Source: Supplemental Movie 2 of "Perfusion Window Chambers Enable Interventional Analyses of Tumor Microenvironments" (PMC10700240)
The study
The authors design a 3D-printed acrylic window chamber with built-in microchannels, an inlet and an outlet. It is implanted on the back of live mice so that tissue under a replaceable coverglass can be imaged while fluids are passed over it.

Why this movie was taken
It is part of the tests of fluid delivery. An implanted chamber is perfused in series with several food dyes and with PBS (colourless buffer). The view is a single colour panel looking down through the round window; the colours are dyes, not fluorescent markers. The coloured dots at right read orange 0 min, green 8 min, red 15 min and blue 23 min, presumably when each dye is started. A printed note says a 30 min video is sped up to 20 s. There is no running clock or scale bar; the coverglass recess is 12.4 mm across in the design. Mouse strain, flow rate, and whether a tumour is present are not stated for this movie.

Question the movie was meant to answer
How does perfused fluid distribute across the chamber over time, and what happens to each dye as the perfusate is changed?

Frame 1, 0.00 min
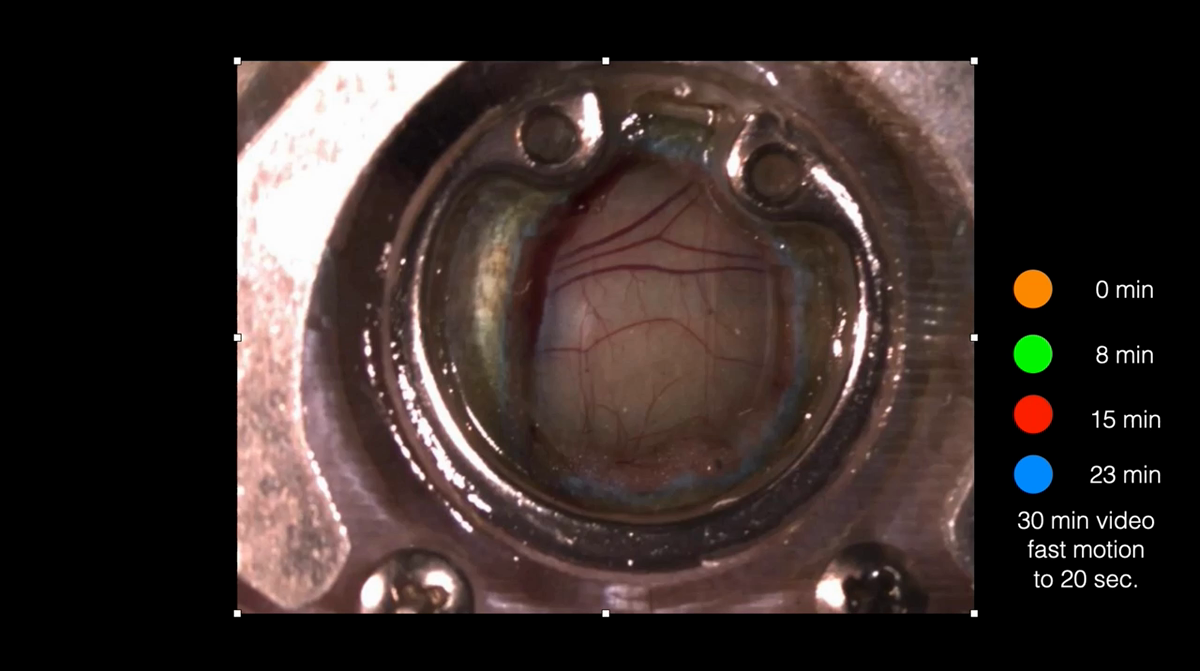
The living part of this system is a disc of mouse back skin, its deep face exposed under the coverglass and supplied by its own circulation. Haemoglobin provides the contrast: wide, dark trunks, probably venules, cross the upper tissue, while thinner, redder vessels, some probably arterioles, arch and branch below. Capillaries, blood flow and lymphatics are not resolved. Blood stays inside endothelium, whereas perfusate should run from inlet to outlet through the thin space over the tissue, outside the vessels. Food dyes are small and water-soluble, so convection should carry them along open paths, while diffusion could take them into interstitium, where blood and lymph could slowly clear them. Successive dyes will therefore test how evenly the surface is bathed, how fully each fluid displaces the last, and whether tissue retains any.

The skin here is clear and its vessels are continuous and sharp, with no orange over them. It is not naive tissue, however: the cut rim is already blue and the gutter around it yellow-green, as expected after dye has passed and been washed off. This opening view therefore cannot be assumed to be the pre-dye baseline. A long dark-red band along one cut margin, reaching down to the end of the arching vessel, is probably blood pooled or clotted outside the vessels.

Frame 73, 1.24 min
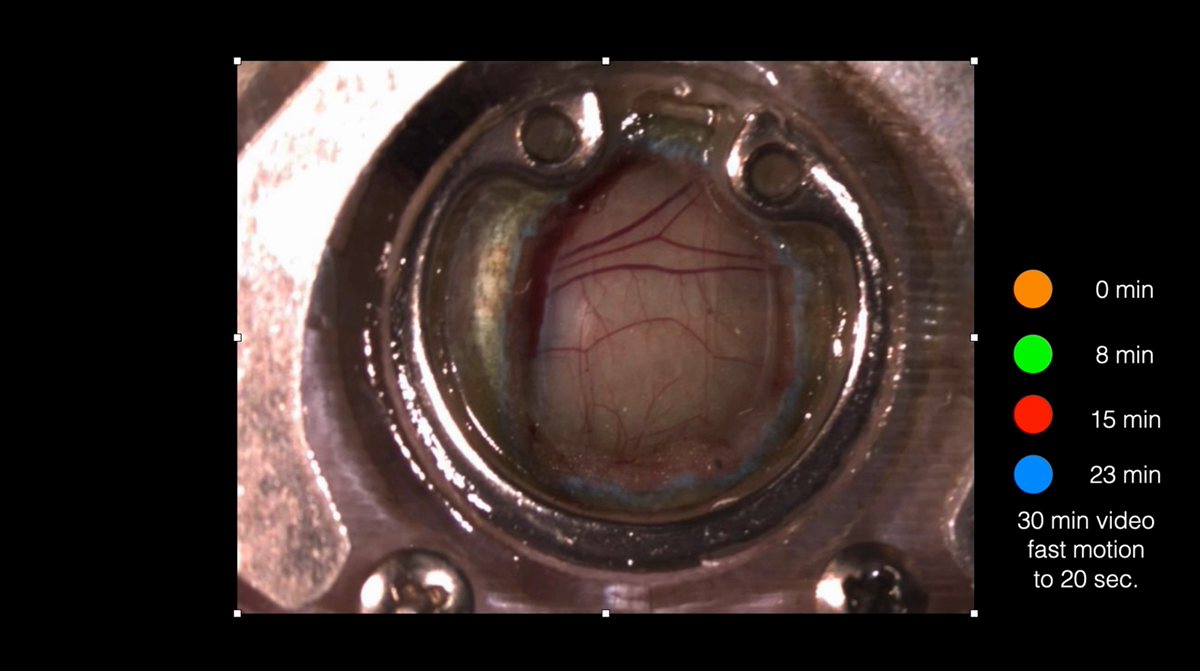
The skin, its vessels, the long blood band and the blue-tinted rim show no new event here, but this stretch cannot serve as a baseline for the living tissue. The picture is almost perfectly still until about 0.8 min, without even the small shifts that breathing normally gives a mouse's skin, and afterwards it changes only slightly. That is what a paused recording being moved by hand would show, and the editing frame around the picture fits a captured screen.

The absence of an orange front therefore says nothing about how long dye takes to reach the tissue. The steady course and width of the venules and arching vessel likewise cannot be counted as stability over a minute, and the fixed blue rim cannot show that tissue dye resists washing. What can be read is only the state of the tissue: perfused-looking vessels, surface largely free of dye, dye colour held at the cut rim, and blood lying along one margin.

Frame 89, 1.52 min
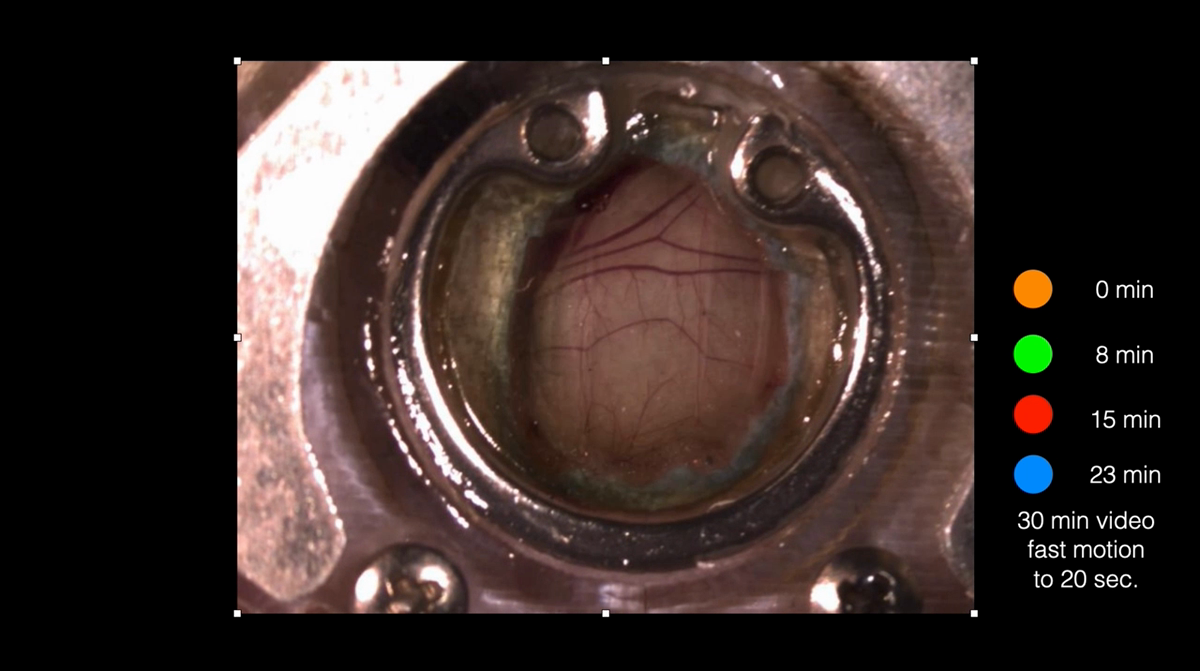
The dye run itself seems to begin in this interval, because the tissue changes its state at a break in the recording at about 1.3 min. In one sampled step the blood band along the cut margin becomes much shorter, the skin sits about 0.1 mm away from its former place, and the gutter beside it changes pattern and turns yellow-olive. Blood cannot withdraw and tissue cannot shift in this way together within seconds, so this is a jump to another time, not the first dye arriving.

After the break, clear fluid appears to be flushing a dilute olive remnant off the skin. The side opposite the blood brightens first, then the middle, then the skin and gutter beside the blood, which dim before they clear, as if darker fluid were pushed toward them; by 1.52 min the middle is about a fifth brighter and the gutter has lost most of its yellow, while the metal does not change. Flow therefore probably enters on the side opposite the blood.

The rim is grey-blue, and greener at the far end, before any dye of this run has reached it, so some colour was left from earlier use. This, not the opening view, is the baseline for later staining. The venules and arching vessel are sharp and continuous.

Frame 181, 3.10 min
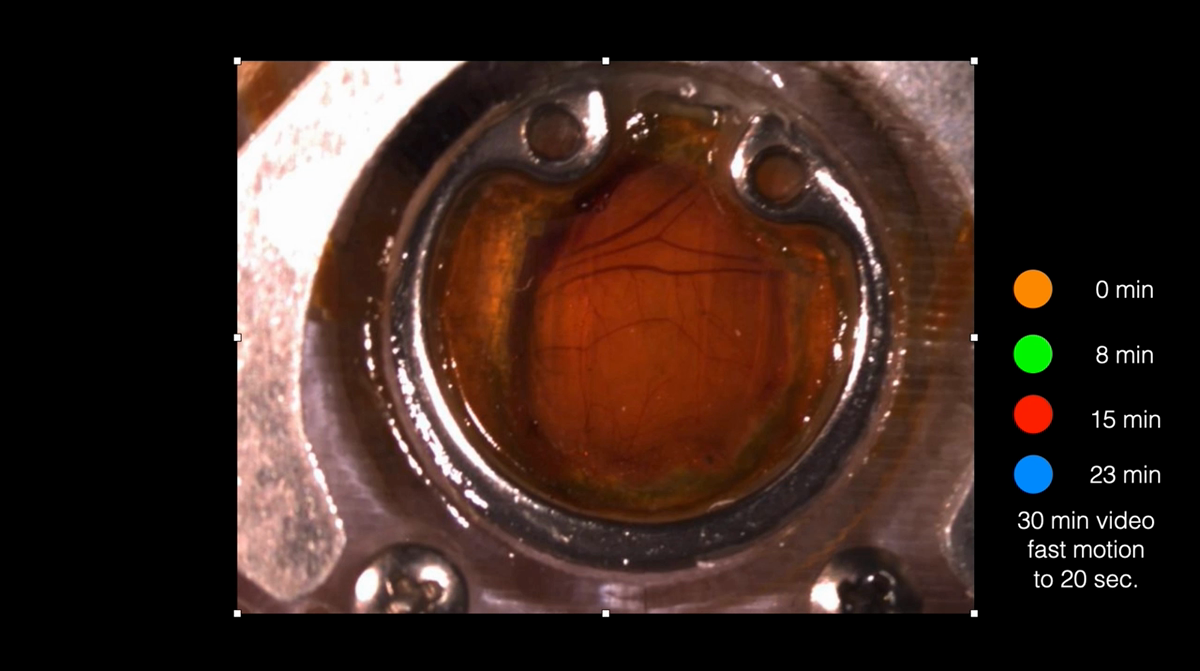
Concentrated orange dye now floods the space over the skin, the first dye of this run to reach it. Within about 16 s of 1.52 min, orange covers the skin, starting from the side near one port; the gutter beside the blood band, the gap between the ports and the far rim follow in that order, by about 2.05 min. That order suggests entry from the leading side, the same side from which the skin had just been rinsed clear. Diffusion of a small dye would cover only about a tenth of a millimetre in that time, so convection must carry it.

The colour deepens until about 2.5 min and then holds, as expected once dye has replaced most of the clear fluid. Some dye may also be entering interstitium, but surface fluid masks it. The far rim turns olive, so its blue residue probably remains beneath the orange. The vessels keep their courses and stay dark; the finest fade because dye absorbs light that gives haemoglobin its contrast, so their fading is no evidence of constriction.

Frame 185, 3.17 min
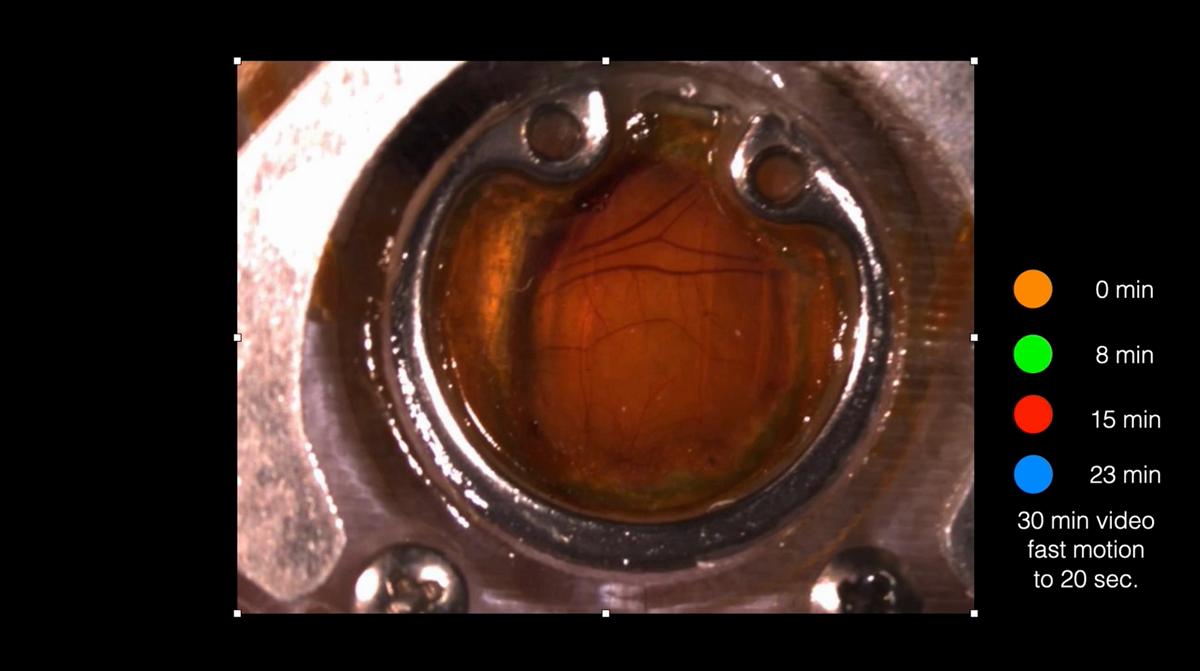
The orange dye still covers the skin at nearly full strength, and the main event is a small movement of the tissue. Within one step at about 3.15 min the skin slips by some 15 micrometres while the metal ring stays in place. The gutter beside the blood band becomes about 7% brighter and the skin edge opposite darkens by 2 to 3%, whereas the skin between changes by only 1 to 3%.

Washout or dye leaving interstitium would thin the colour across the skin progressively, and neither would move tissue, so this is probably a slight mechanical shift of the skin under the glass. Breathing, a posture change or a change in fluid pressure could all do it, and each would alter the depth of dye or the slope of the tissue most at its edges. The arching vessel and its fine branches stand out slightly better, which fits this optical change better than dilation. The far rim remains olive, consistent with blue residue under the orange.

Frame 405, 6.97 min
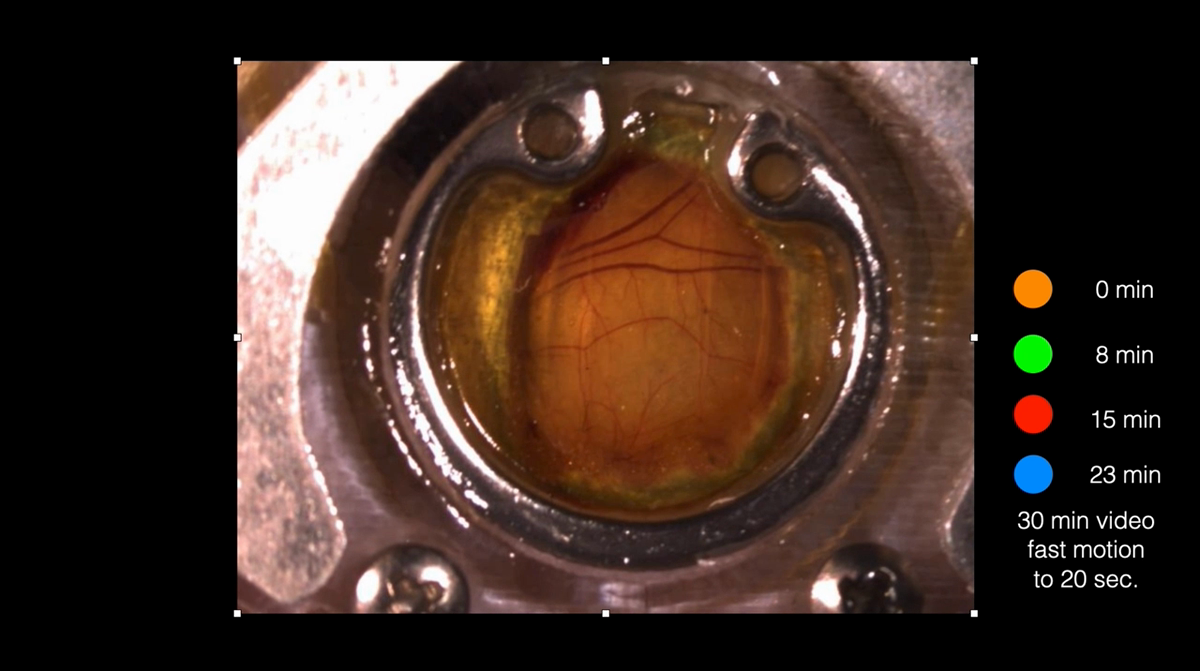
The orange dye is now washing off the skin, probably because buffer is replacing it, although no buffer step is labelled before green at 8 min. The orange layer stays at full strength until about 4.2 min, then thins in two stages: a first loss to about 4.8 min, a pause to about 5.7 min, and a larger loss to 6.97 min. The middle of the skin leads and the side beside the blood band stays orange longer. Diffusion out of tissue would not stop and restart, so the steps probably come from interrupted flow or a change in its rate.

Filling took about half a minute, but clearing takes minutes and is still incomplete. Those pauses explain part of this, and mixing and slow flow along surfaces, or dye leaving interstitium, could add to it: over several minutes a small dye can diffuse a few tenths of a millimetre. The remaining tan-orange cannot separate these.

The venules and arching vessel sharpen without changing course or obvious width, supporting earlier masking by dye rather than constriction. The rim stays green-olive, consistent with blue residue that this wash has not removed.

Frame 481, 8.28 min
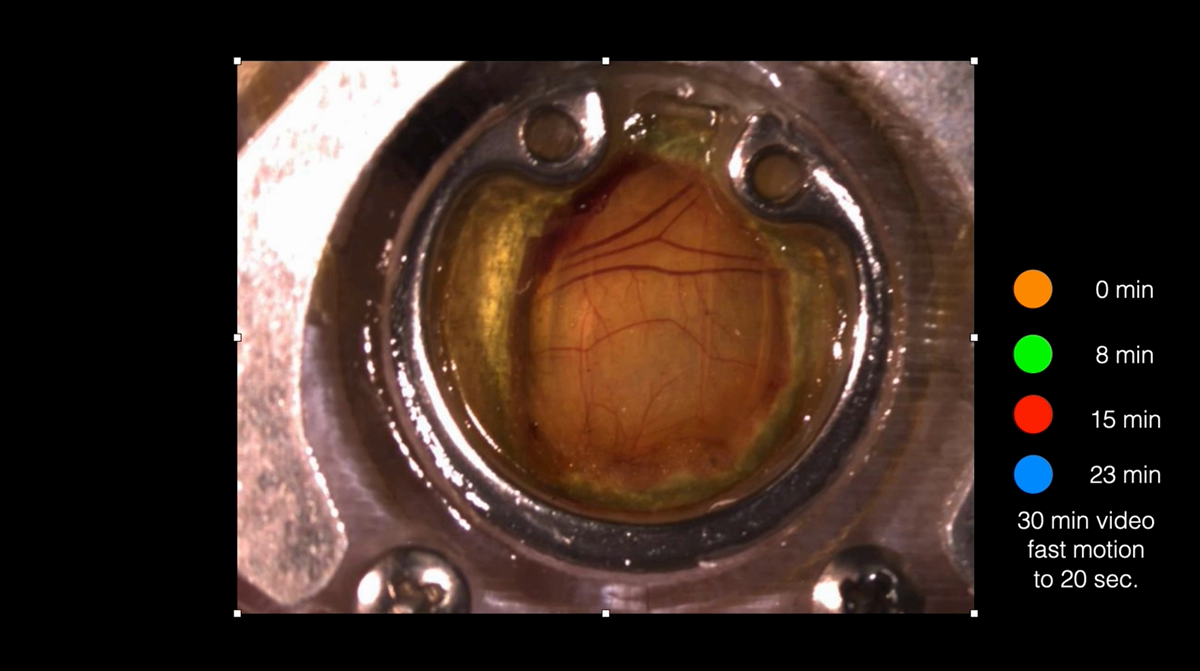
The orange dye keeps leaving the skin slowly, and green has not yet visibly spread although it is labelled at 8 min. The skin pales a little further from orange toward tan-pink, and the venules, arching vessel and fine lower branches stand out better. The loss is gradual, unlike the half-minute filling. That fits a tail in which the easily flushed fluid has already gone and the remainder comes from slow-moving layers, or from dye diffusing back out of interstitium; uptake into blood or lymph could add to it but cannot be seen.

The gutter beside the clotted margin and the gap between the ports turn slightly more yellow-green. Thinning orange over the earlier residue explains this better than new green dye, because the change is gradual. Only in the last few seconds does the skin on the side where orange entered begin to darken, which may be the first edge of the next fluid. The skin will therefore probably meet green while still carrying some orange. The vessels keep their course, with no obvious change in width.

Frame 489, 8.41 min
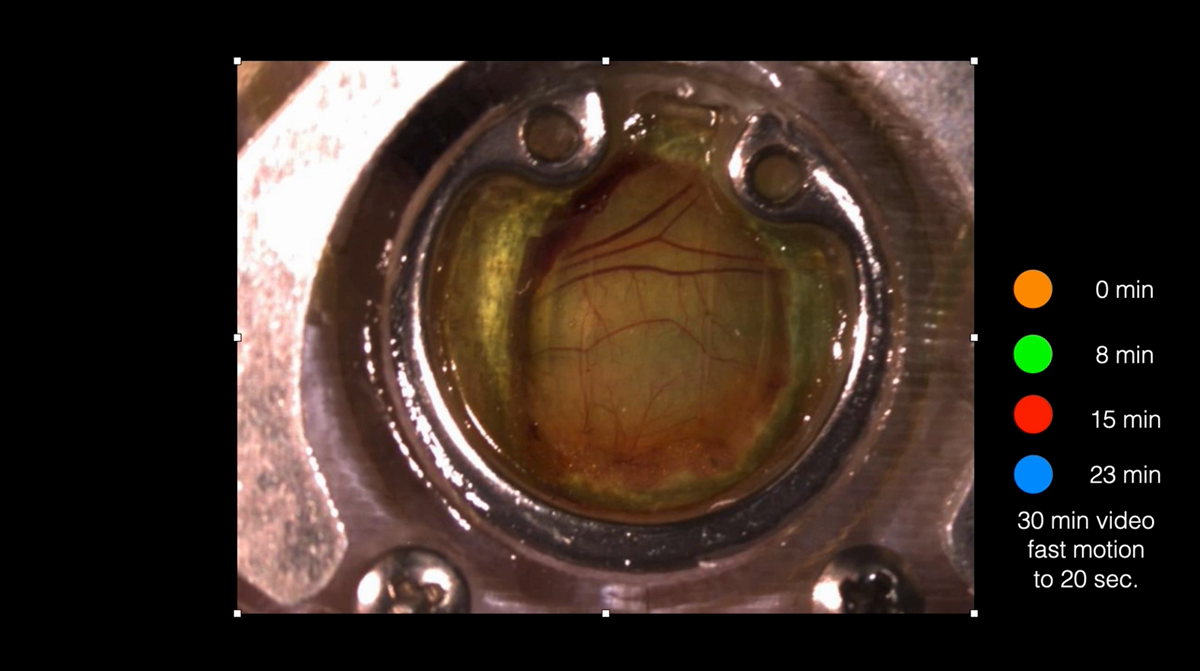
The second dye, green, is now sweeping over the skin: within about eight seconds its tan-orange turns olive-brown, while the surrounding metal hardly changes, which argues against a camera adjustment. The side away from the clotted margin and the venule region turn first, then the middle, then the clotted side and its gutter, while the far end from the ports stays orange. This repeats the order in which orange arrived, so entry from the leading side and a poorly flushed far end look like properties of the chamber. A small dye would diffuse less than a tenth of a millimetre in this time, so convection is carrying it.

Olive rather than clean green fits green fluid mixing with, or lying over, orange left in slow fluid layers or in interstitium. The gutter's slow greening before this was not the front, since that gutter darkens only after the leading skin has. The delay behind the 8 min label cannot be read exactly, because the opening still images make the frame times differ from the time of the run.

The vessels darken but keep their course and width, probably because green dye absorbs red light, not because of deoxygenation.

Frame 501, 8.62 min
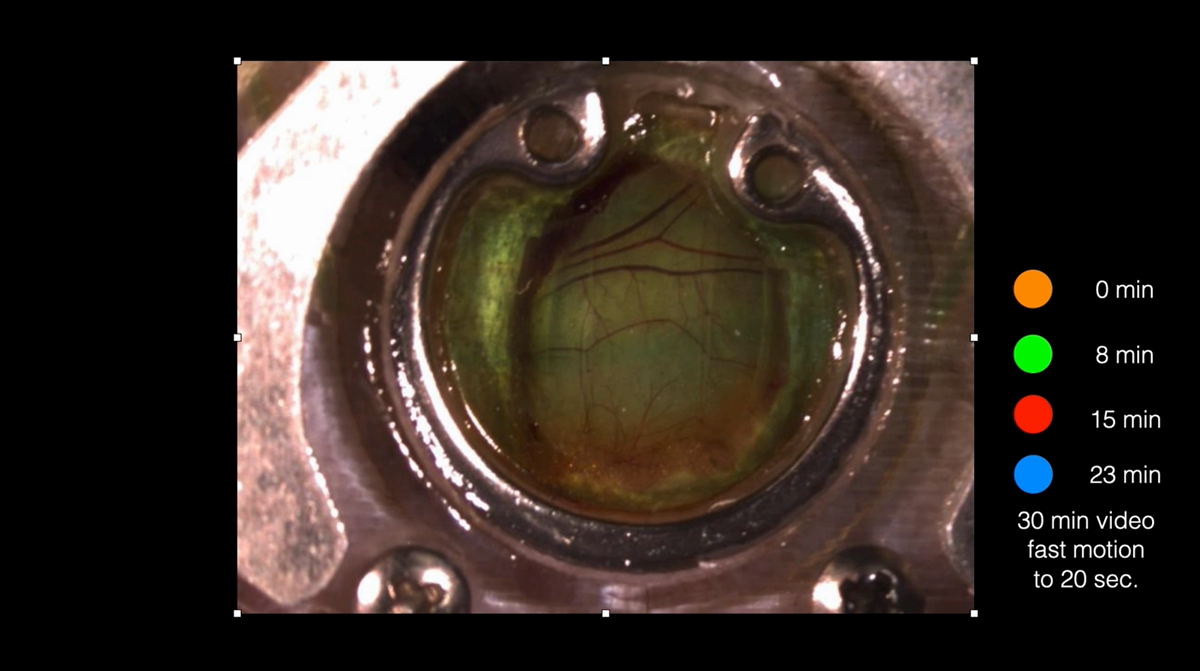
The green dye now bathes most of the skin, replacing or overlying the remaining orange within about 13 s. Green deepens across the middle and up among the venules, then the clotted side and its gutter follow, turning from yellow to green. Diffusion would carry a small dye only about 0.1 mm in this time, so bulk flow is still doing the work.

The far end from the ports keeps a brown-orange crescent, and green advances only slightly into it. The crescent is probably a slow-flow pocket that exchanges fluid poorly, although orange held in the tissue there could look the same. Cells in that pocket would meet a new perfusate later and more dilute than cells in the middle.

The widest trunk now looks almost black while the forked vessel beside it stays redder, which fits a venule beside an arteriole seen through dye that absorbs red light. Neither visibly changes course or width, so there is no sign of a vascular response.

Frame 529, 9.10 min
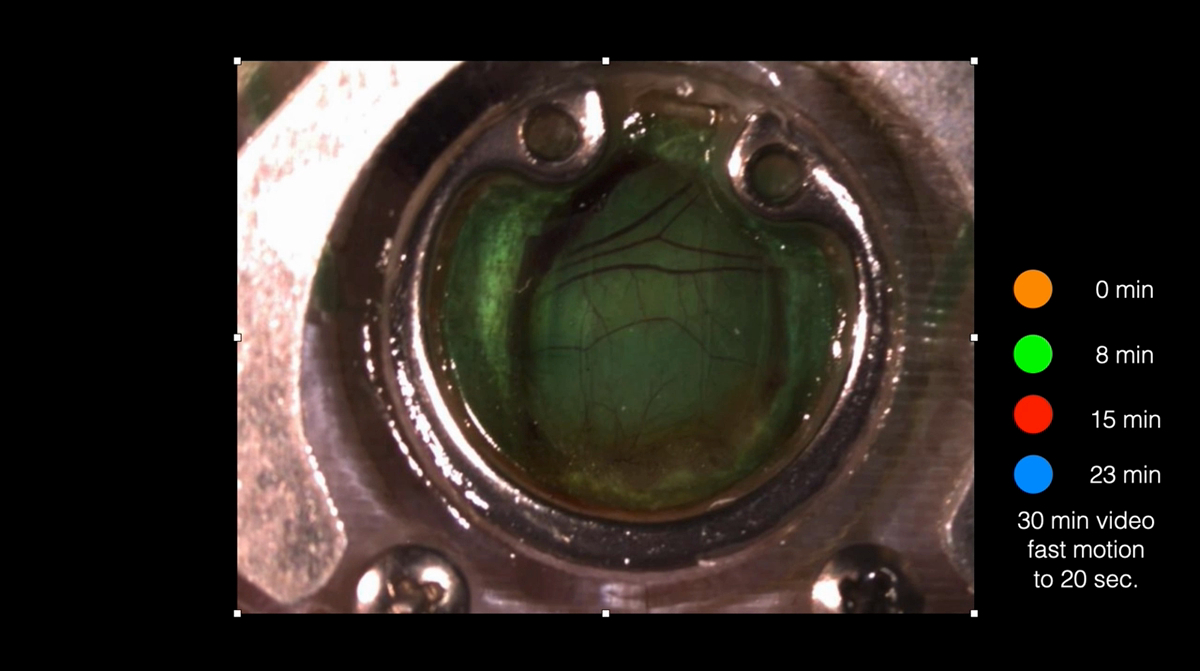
The green dye has now displaced or masked most of the orange over the skin, and it is reaching the far end, the last part to exchange. Over about 29 s the middle shifts from olive to a deep blue-green, and the clotted-side gutter loses its yellow. The far crescent fades from orange to a narrower olive-brown band, mostly by about 8.9 min and more slowly afterwards. A small dye would diffuse only about 0.15 mm in this time, much less than the crescent's width, so slow convection is probably flushing this pocket; it is poorly swept, not closed off. Its persistent brown could be mixed fluid, orange held in interstitium, or tissue colour seen through green, and only a clear wash would separate these.

The arching and forked vessels lose much of their redness but keep their course and width. Thickening green dye, which absorbs red light, explains this without a fall in blood oxygen, and makes colour a weaker guide to arterioles versus venules.

